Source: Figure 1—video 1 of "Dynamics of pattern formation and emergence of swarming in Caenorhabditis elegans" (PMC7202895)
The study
The authors put large numbers of C. elegans on agar plates near or on bacterial food, film how the worms distribute themselves, and ask how oxygen, bacteria and worm density affect this. They compare the laboratory strain N2 with npr-1 mutants, which differ from it in their response to oxygen, and build a mathematical model.

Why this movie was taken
To follow worms and their food together by time-lapse fluorescence microscopy. The worms are npr-1 mutants around a lawn of GFP-labelled bacteria (the text names E. coli OP50 for these experiments). The single greyscale panel shows GFP fluorescence: brighter means more bacterial signal. The label is in the bacteria, not the worms. The printed clock runs from 00:00:17 to 02:47:34, read as h:min:s by analogy with the paper's other movies. No scale bar is visible, and the frame interval and number of worms in this movie are not stated.

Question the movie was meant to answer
How are the worms and the bacteria distributed around the lawn, how does each change over time, and how do the two relate?

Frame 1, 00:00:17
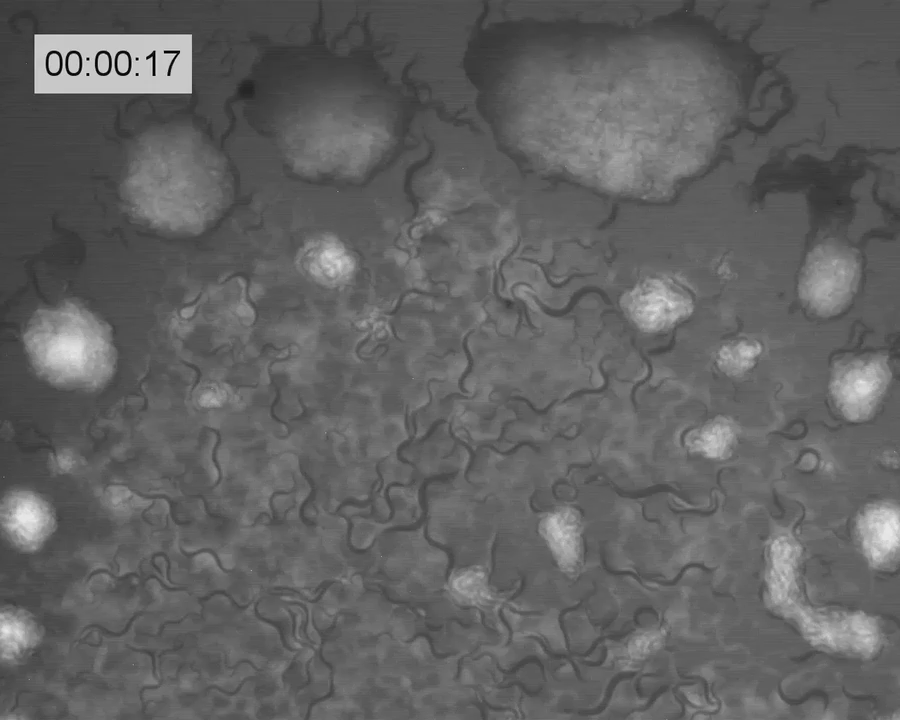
The system couples a feeding animal, its bacterial food and the oxygen both consume. C. elegans swallows bacteria and also displaces them as it crawls. In other work, URX and related neurons sense oxygen through soluble guanylate cyclases. NPR-1 signalling in N2 dampens this response, whereas npr-1 mutants avoid ambient oxygen (about 21%), slow down at lower levels and gather on food. Dense bacteria and packed worms respire faster than oxygen diffuses in, so crowding could create the low oxygen these animals prefer. The movie tests how worm grouping and food distribution shape each other.

The mutants are already partly aggregated. Single worms and loose bundles, unlabelled and therefore dark, thread through a patchy, moderately fluorescent lawn. Elsewhere, compact masses with a woven texture and protruding bodies appear to be worm clusters. Many carry far more GFP than the surrounding lawn, suggesting that bacteria are concentrated in or around them, though thickness also raises the signal. The largest masses lie beside smoother, dimmer ground, perhaps depleted or never covered, and two grade from bright on the lawn-facing side to dark on the far side. Worms there probably hold less food. One frame cannot show whether the worms gathered on pre-existing dense food or collected it themselves.

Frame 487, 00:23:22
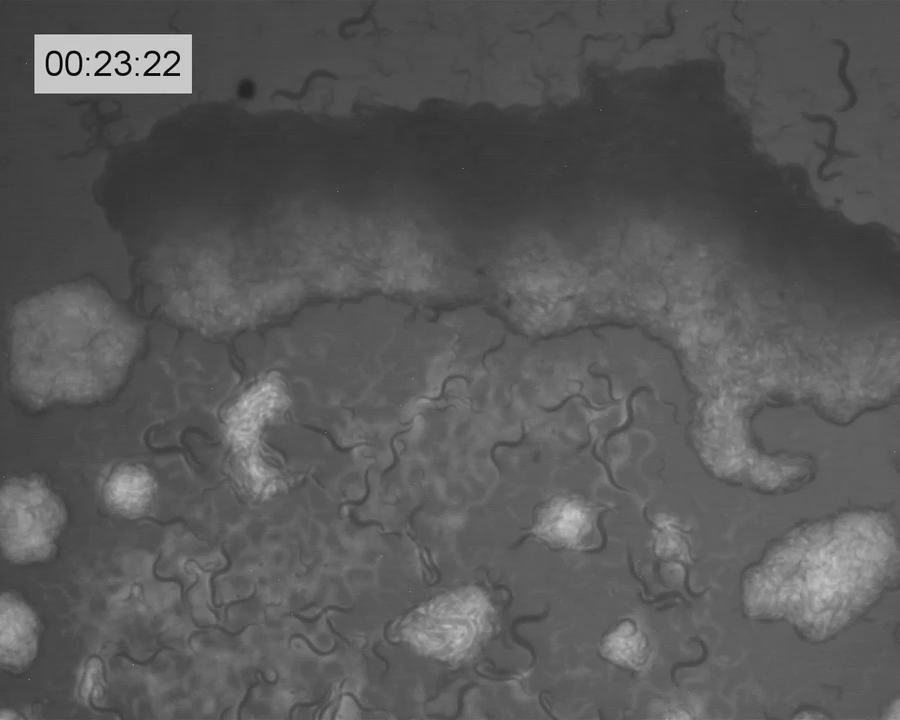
The mutants are merging into one collective that moves onto the remaining food. The two leftmost of the large masses join by 7 min, and by 11 min the largest has extended an arm of worms into the lawn, where a small bright cluster had been and was probably absorbed. By 20 min the masses form one continuous band. Its rear then leaves ground it had covered, with only scattered worms behind, while its front covers former lawn, so the band has advanced as well as fused.

GFP stays high at the lawn-facing front and low behind, consistent with worms meeting food in front and exhausting it toward the rear. Bacteria between worms cannot be separated from bacteria in their guts. Patches thin even ahead of the band, favouring depletion for the smooth ground there, through feeding or transfer into clusters. One cluster beside the lawn dims as it enlarges, suggesting consumption or dilution by arriving worms. Oxygen avoidance probably holds the band together while food loss biases its movement.

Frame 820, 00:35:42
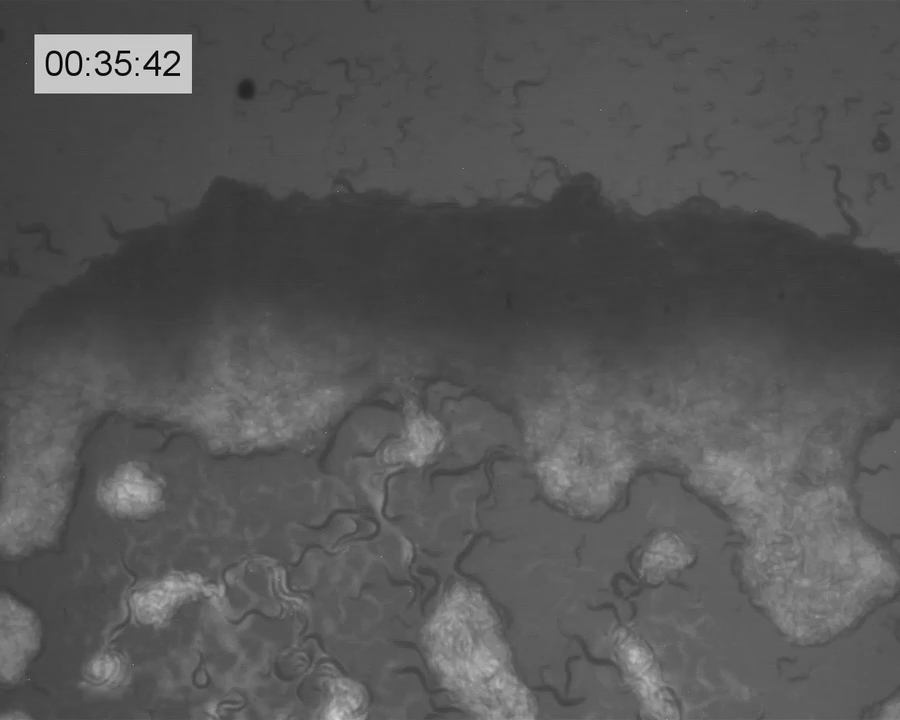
The band now travels by taking in satellite clusters while worms leave its rear. The large cluster beside its left end joins first, followed by the elongated bright one. A cluster ahead stretches toward the band and becomes a lobe of it, and an arm reaches the large right-hand cluster. Bright GFP enters the front with these mergers, then spreads and dims, consistent with mixing and feeding. The rear advances by roughly a worm length and the GFP-poor zone persists, so worms there are probably moving forward to replace lost food. The mid-front stalls beside smooth ground until about 29 min, then moves on.

In the bay between lobes, worms converge on a faint remnant of lawn, which becomes a compact bright cluster as nearby patches vanish, then links to the band. This supports worms concentrating bacteria, not only finding dense food, although thickness may contribute. Their bodies probably sweep or carry bacteria inward, while local oxygen depletion could keep worms there; oxygen is not measured here.

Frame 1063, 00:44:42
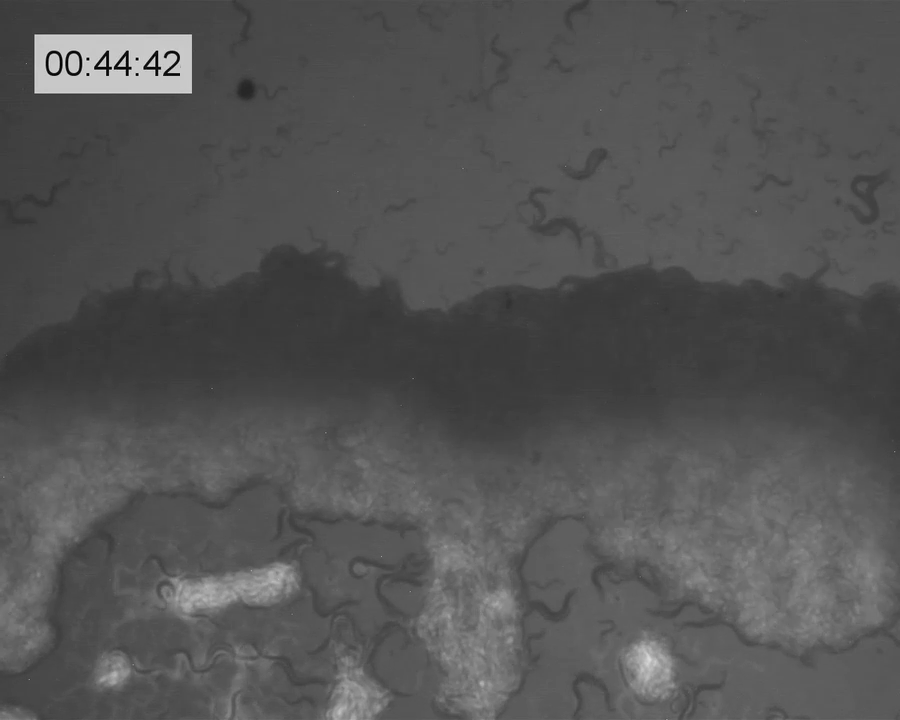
The band keeps sweeping forward as a collective, its rear withdrawing steadily by more than a worm length and leaving only stragglers. The bay's bright cluster is absorbed first, then small clusters on both flanks, and from about 42 min an arm across smooth ground joins the large elongated cluster. The right-hand lobe's tip barely advances meanwhile, so the front fills in and straightens unevenly before the new arm breaks its outline.

The GFP-poor zone moves forward with the rear and bulges farthest where the bay closed, between food-rich lobes. Worms there probably had little bacteria left to share, while GFP in the right-hand lobe spreads and dims, as feeding and mixing would predict. Ahead, a loose string of worms contracts into a compact bright bar while nearby lawn patches fade, again supporting concentration of bacteria by worms. Such clusters probably act as food parcels for the band, and joining them may also preserve low oxygen.

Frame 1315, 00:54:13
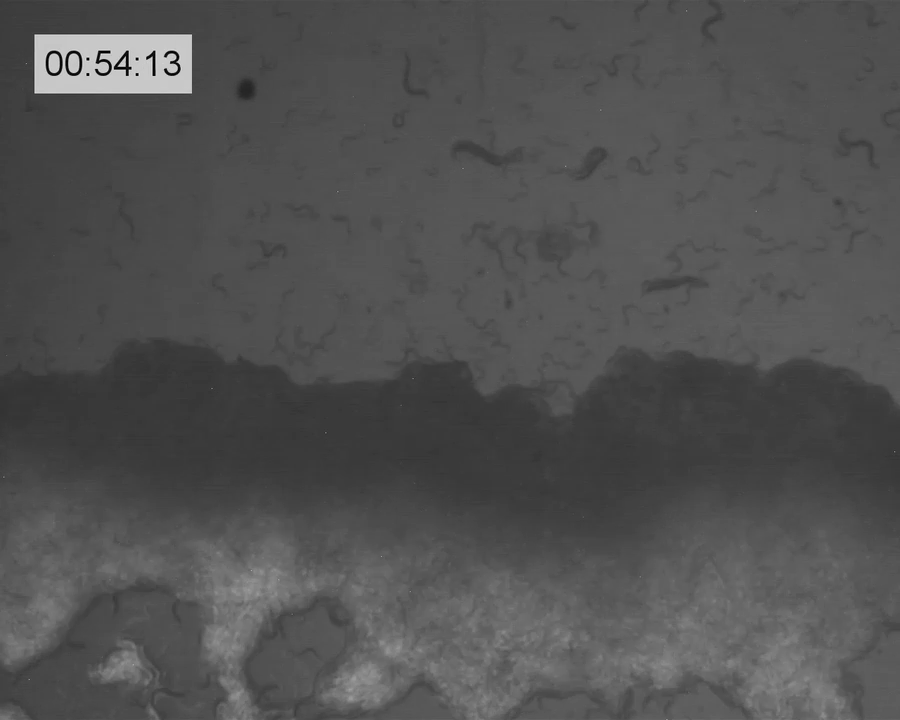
The band is gaining food by absorbing clusters at its front while its rear gives up exhausted ground. By about 46 min a neck of worms bridges it to the bright right-hand cluster, which becomes a lobe within a minute or so. The bar rounds up and stays in place as the front crosses smooth ground to meet it at about 51 min; the cluster below follows. Their concentrated GFP then spreads into the front, and smooth ground is left as an almost enclosed pocket, so joins outrun the filling between them.

The rear withdraws by roughly a worm length, and the GFP-poor zone keeps a similar depth, as if worms deplete bacteria and move forward at matched rates. Late on, the rear notches near where this zone reaches farthest forward, suggesting that worms leave sooner where food is scarcest. Some thick, dark bundles or large individuals stay behind for minutes, so not all respond alike.

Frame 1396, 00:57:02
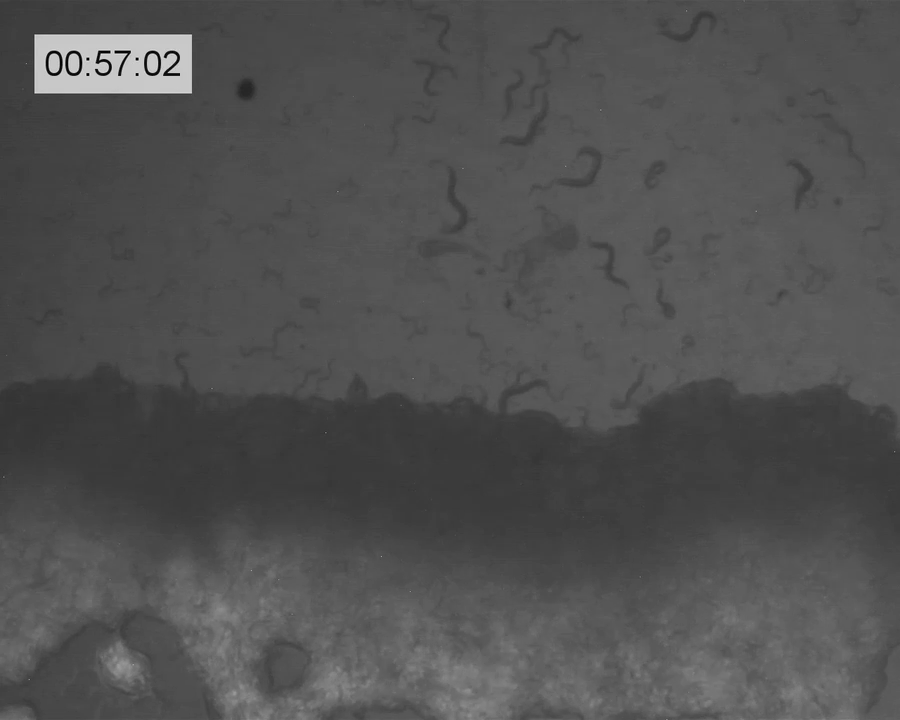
The band is now consolidating: worms close its internal gaps, and its rear edge straightens as it withdraws. The almost enclosed pocket shrinks steadily to less than half its width, closing mainly from the rear and from the side where a bright patch has dispersed into the front. Because this ground has little GFP, food there is unlikely to be what draws the worms in. Closing a gap shortens the exposed margin and may help keep oxygen low, though passive spreading of packed worms could do the same.

At the rear, bulges retreat while the notch advances less, so neighbours catch up. This weakens my idea that local food scarcity sets departure; edge exposure may matter too. The GFP-poor zone moves forward with the rear, and the brightest streaks in front even out, consistent with mixing and feeding. A bright satellite persists and rounds up as the front nears it. Several large, probably adult, worms roam the vacated ground singly, so some of the earlier thick forms were individuals.

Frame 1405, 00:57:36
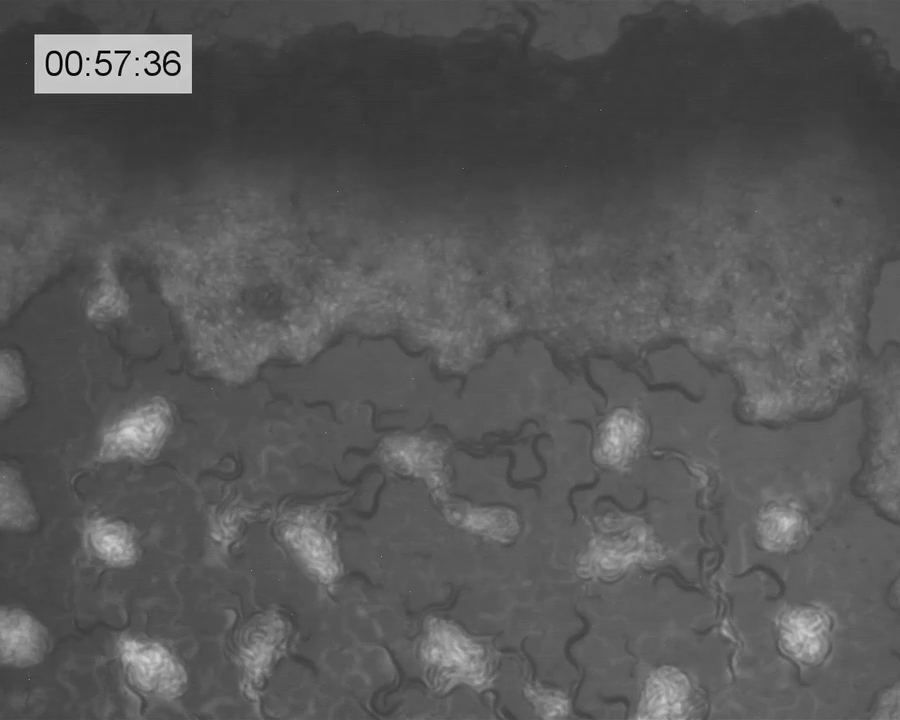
The band itself barely moves in this half minute. The plate was repositioned, since the rear edge's notch and bulges shift together, so the jump is not crawling. Within the band, worms have closed the enclosed pocket, leaving a dim, textured spot. Bodies apparently filled this food-poor ground before GFP mixed in, which supports gap closure without food as the lure. The neighbouring bright satellite now tapers into the front through a neck, probably the start of its absorption.

The new view shows what lies ahead: woven, GFP-rich worm clusters separated by ground that keeps only faint sinuous streaks, probably bacteria left along worm tracks. Single worms and a loose chain cross between the clusters, and one cluster has concentric coils of bodies, as if worms are circling inside it. Most visible bacterial signal therefore sits with grouped worms, so the front will meet food mainly as parcels. This fits worms gathering bacteria while grazing the spaces between, though how these clusters formed was not seen here.

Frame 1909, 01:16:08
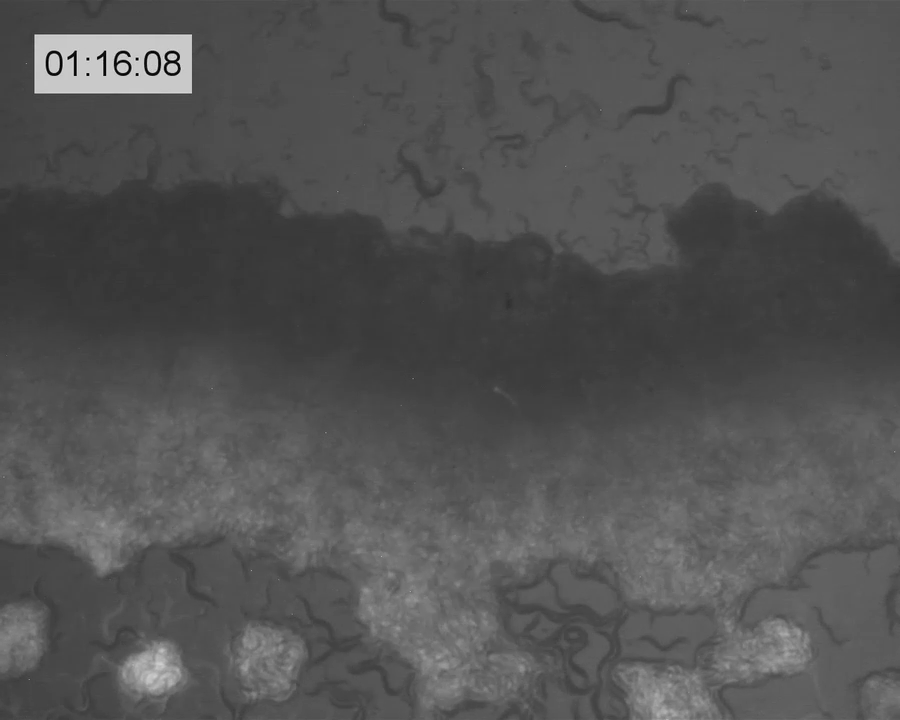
The band now behaves like a travelling wave: worms take in clustered food at the front, use it up inside, and leave the ground behind. Front and rear each advance by roughly two large-worm lengths, and the rear moves fairly steadily. Areas that were GFP-rich front have become GFP-poor rear, so bacteria are probably being eaten faster than they are carried along.

Clusters also fuse with each other before the band arrives. A paired cluster contracts into one mass, and clusters on the right join into a curved bar by 67 min, which the front takes in by 73 min. Necks of worms connect clusters to the front, then thicken into lobes as their GFP spreads, while two unjoined clusters hardly move.

The rear notch deepens again beside a lagging bulge, near the deepest GFP-poor zone, partly restoring local food shortage as a trigger for departure. Many small worms, probably larvae, lie scattered behind with a few large ones.

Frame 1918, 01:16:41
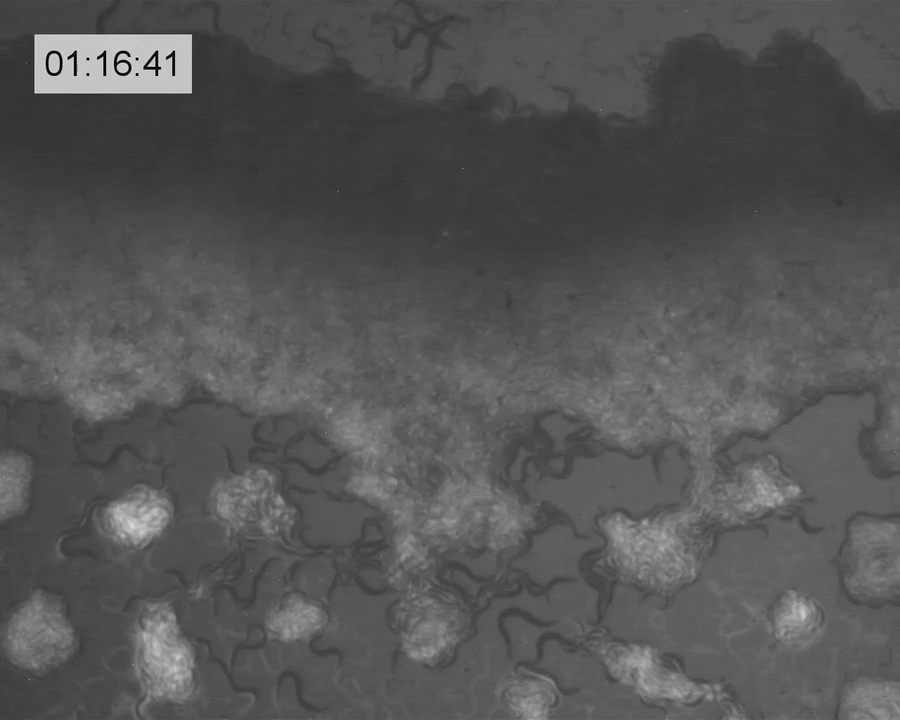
The band makes no measurable advance in this half minute: front, rear and clusters jump together because the plate was repositioned. The real changes are in how worms join up ahead. Two neighbouring GFP-rich clusters, previously separated by a dark seam, now merge while keeping their neck to the front, so satellites can pool worms and food within about half a minute. Loose, GFP-poor worms in the adjacent gap leave most of it, and those remaining draw into a tangle against the front, probably favouring contact and lower oxygen over exposed ground. One isolated cluster turns ragged, trailing worms toward the central lobe.

Newly visible ground repeats the earlier pattern: compact clusters hold most of the bacterial signal, with faint streaks between them. Behind the rear, several large worms now touch in a star-shaped group without appreciable GFP. If it is more than a chance encounter, worms can group without local food, but the contact may be transient.

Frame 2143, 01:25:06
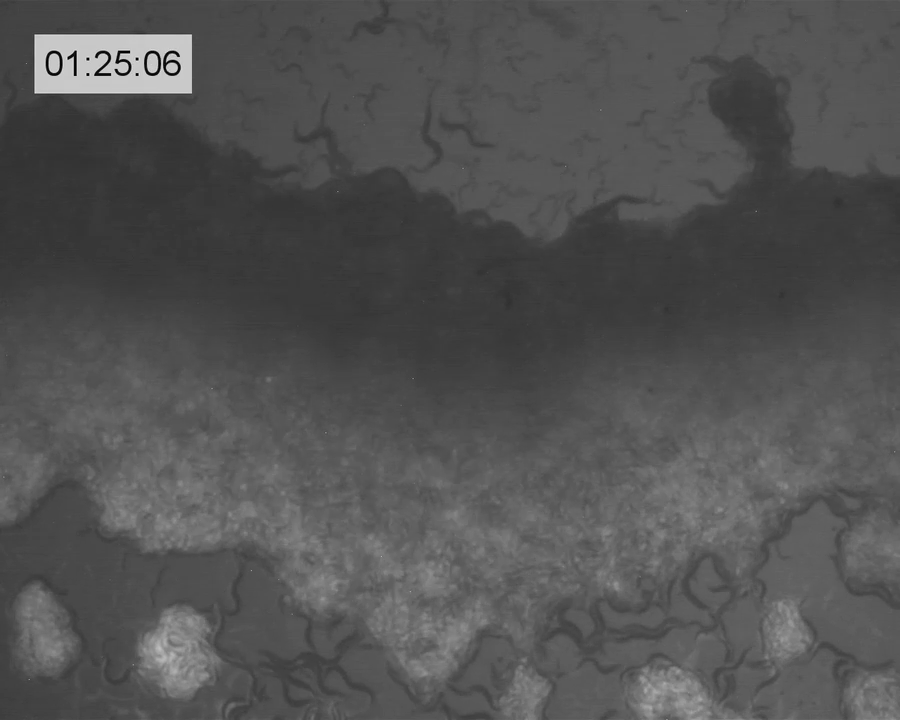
The band advances by turning isolated food parcels into a continuous front, while its rear fragments unevenly. The ragged cluster first gains a neck to the front, then bridges it to the central lobe; worms close the pockets on both sides by about 01:21. The compact bright cluster to its left barely moves until the front reaches it at about 01:22, and within three minutes its GFP blends into the band. That is probably too fast for feeding alone, so mixing likely dominates this early dimming, with consumption following as the GFP-poor zone moves forward.

At the rear, worms drain from both flanks of the lagging bulge while its tip hardly withdraws, leaving a thick knot on a narrowing stalk. The knot has little GFP, so contact or locally depleted oxygen, rather than food, probably holds it together. The earlier star-shaped group of large worms has dispersed, favouring a transient contact there.

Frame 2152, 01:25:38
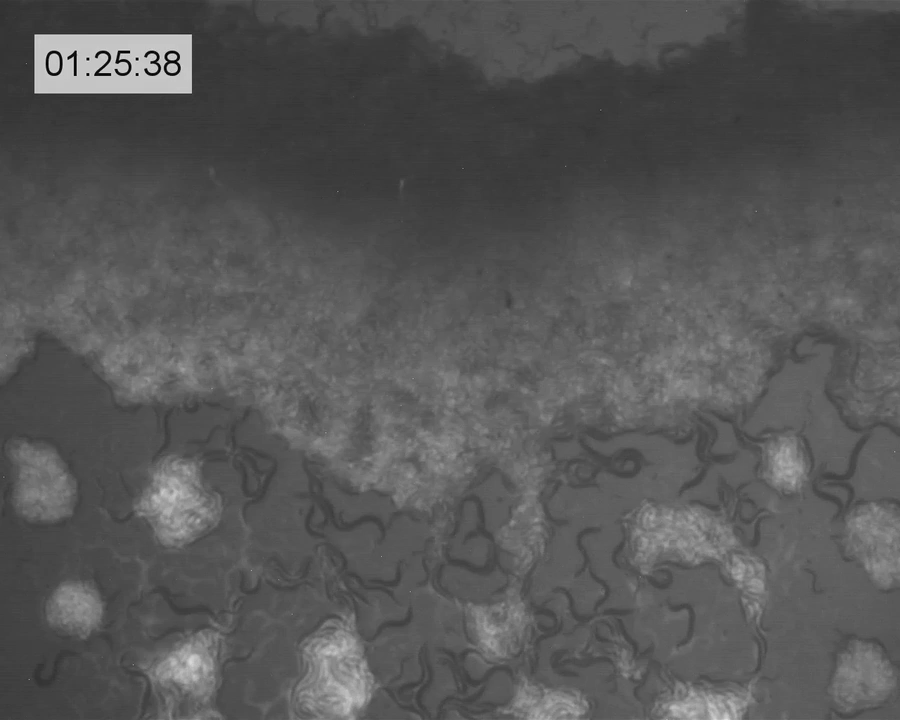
The band makes no clear advance in this half minute: its front, rear notch and clusters jump together because the plate was repositioned. The real change is local. The central lobe loses its pointed tip, leaving only a few loose worms, so protrusions toward food can be withdrawn as well as extended. Beside it, worms turn a narrow approach to a GFP-rich cluster into a continuous neck, probably the start of another absorption.

The newly visible ground is busier than before. Some clusters are strung together by loose chains of large, dark worms, and one extends a tail of bodies, whereas others are compact and unconnected. These chains probably let worms move between food parcels and pull neighbours together, though single crossings have not been followed. Faint GFP streaks between clusters again suggest grazed lawn with bacteria left along tracks. The lagging knot is now out of view, so its fate is unknown.

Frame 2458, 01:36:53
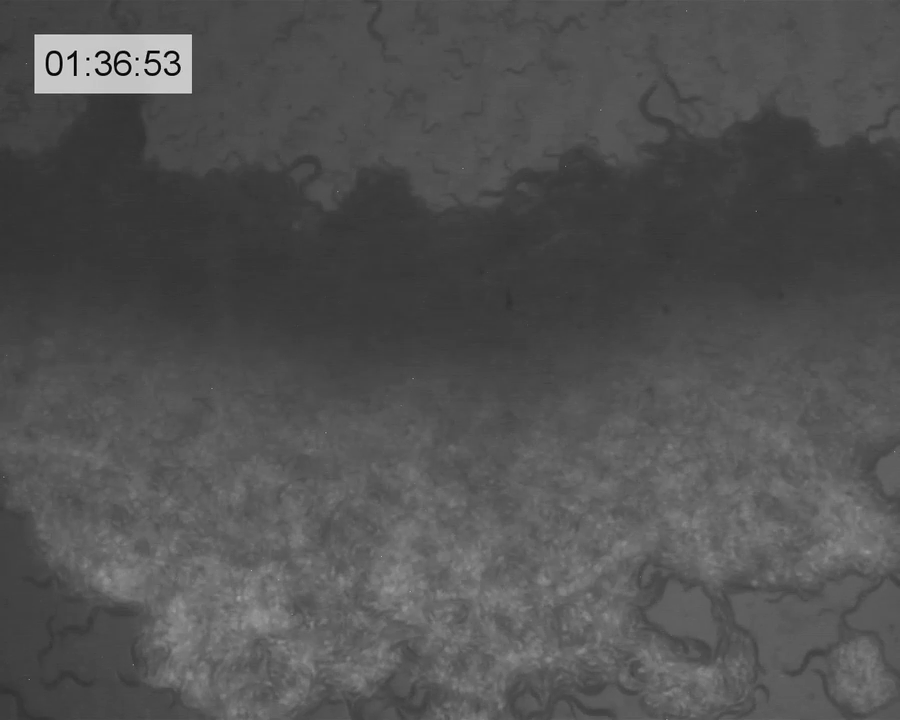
The band is thickening because its front gains ground faster than its rear gives it up. Worms bridge to the GFP-rich left cluster by about 01:27 and disperse it into the front by 01:29:34, while two right-hand clusters join around a pocket that then closes. Necks next reach the clusters farther ahead, and by about 01:35 most of the gaps between them have filled. Loose, dark worms occupied several of these gaps before the necks formed, supporting the idea that chains help recruit clusters. Sparsely connected clusters mostly stay put until the front arrives, and one at lower right is still separate.

The rear withdraws by one to two large-worm lengths and becomes scalloped, with one narrow projection lagging. The GFP-poor zone keeps a similar depth, so the added thickness is mostly food-containing front. New parcels probably arrive faster than worms deplete them, though their GFP evens out within minutes, as mixing would predict. Small worms and a few large ones remain behind.

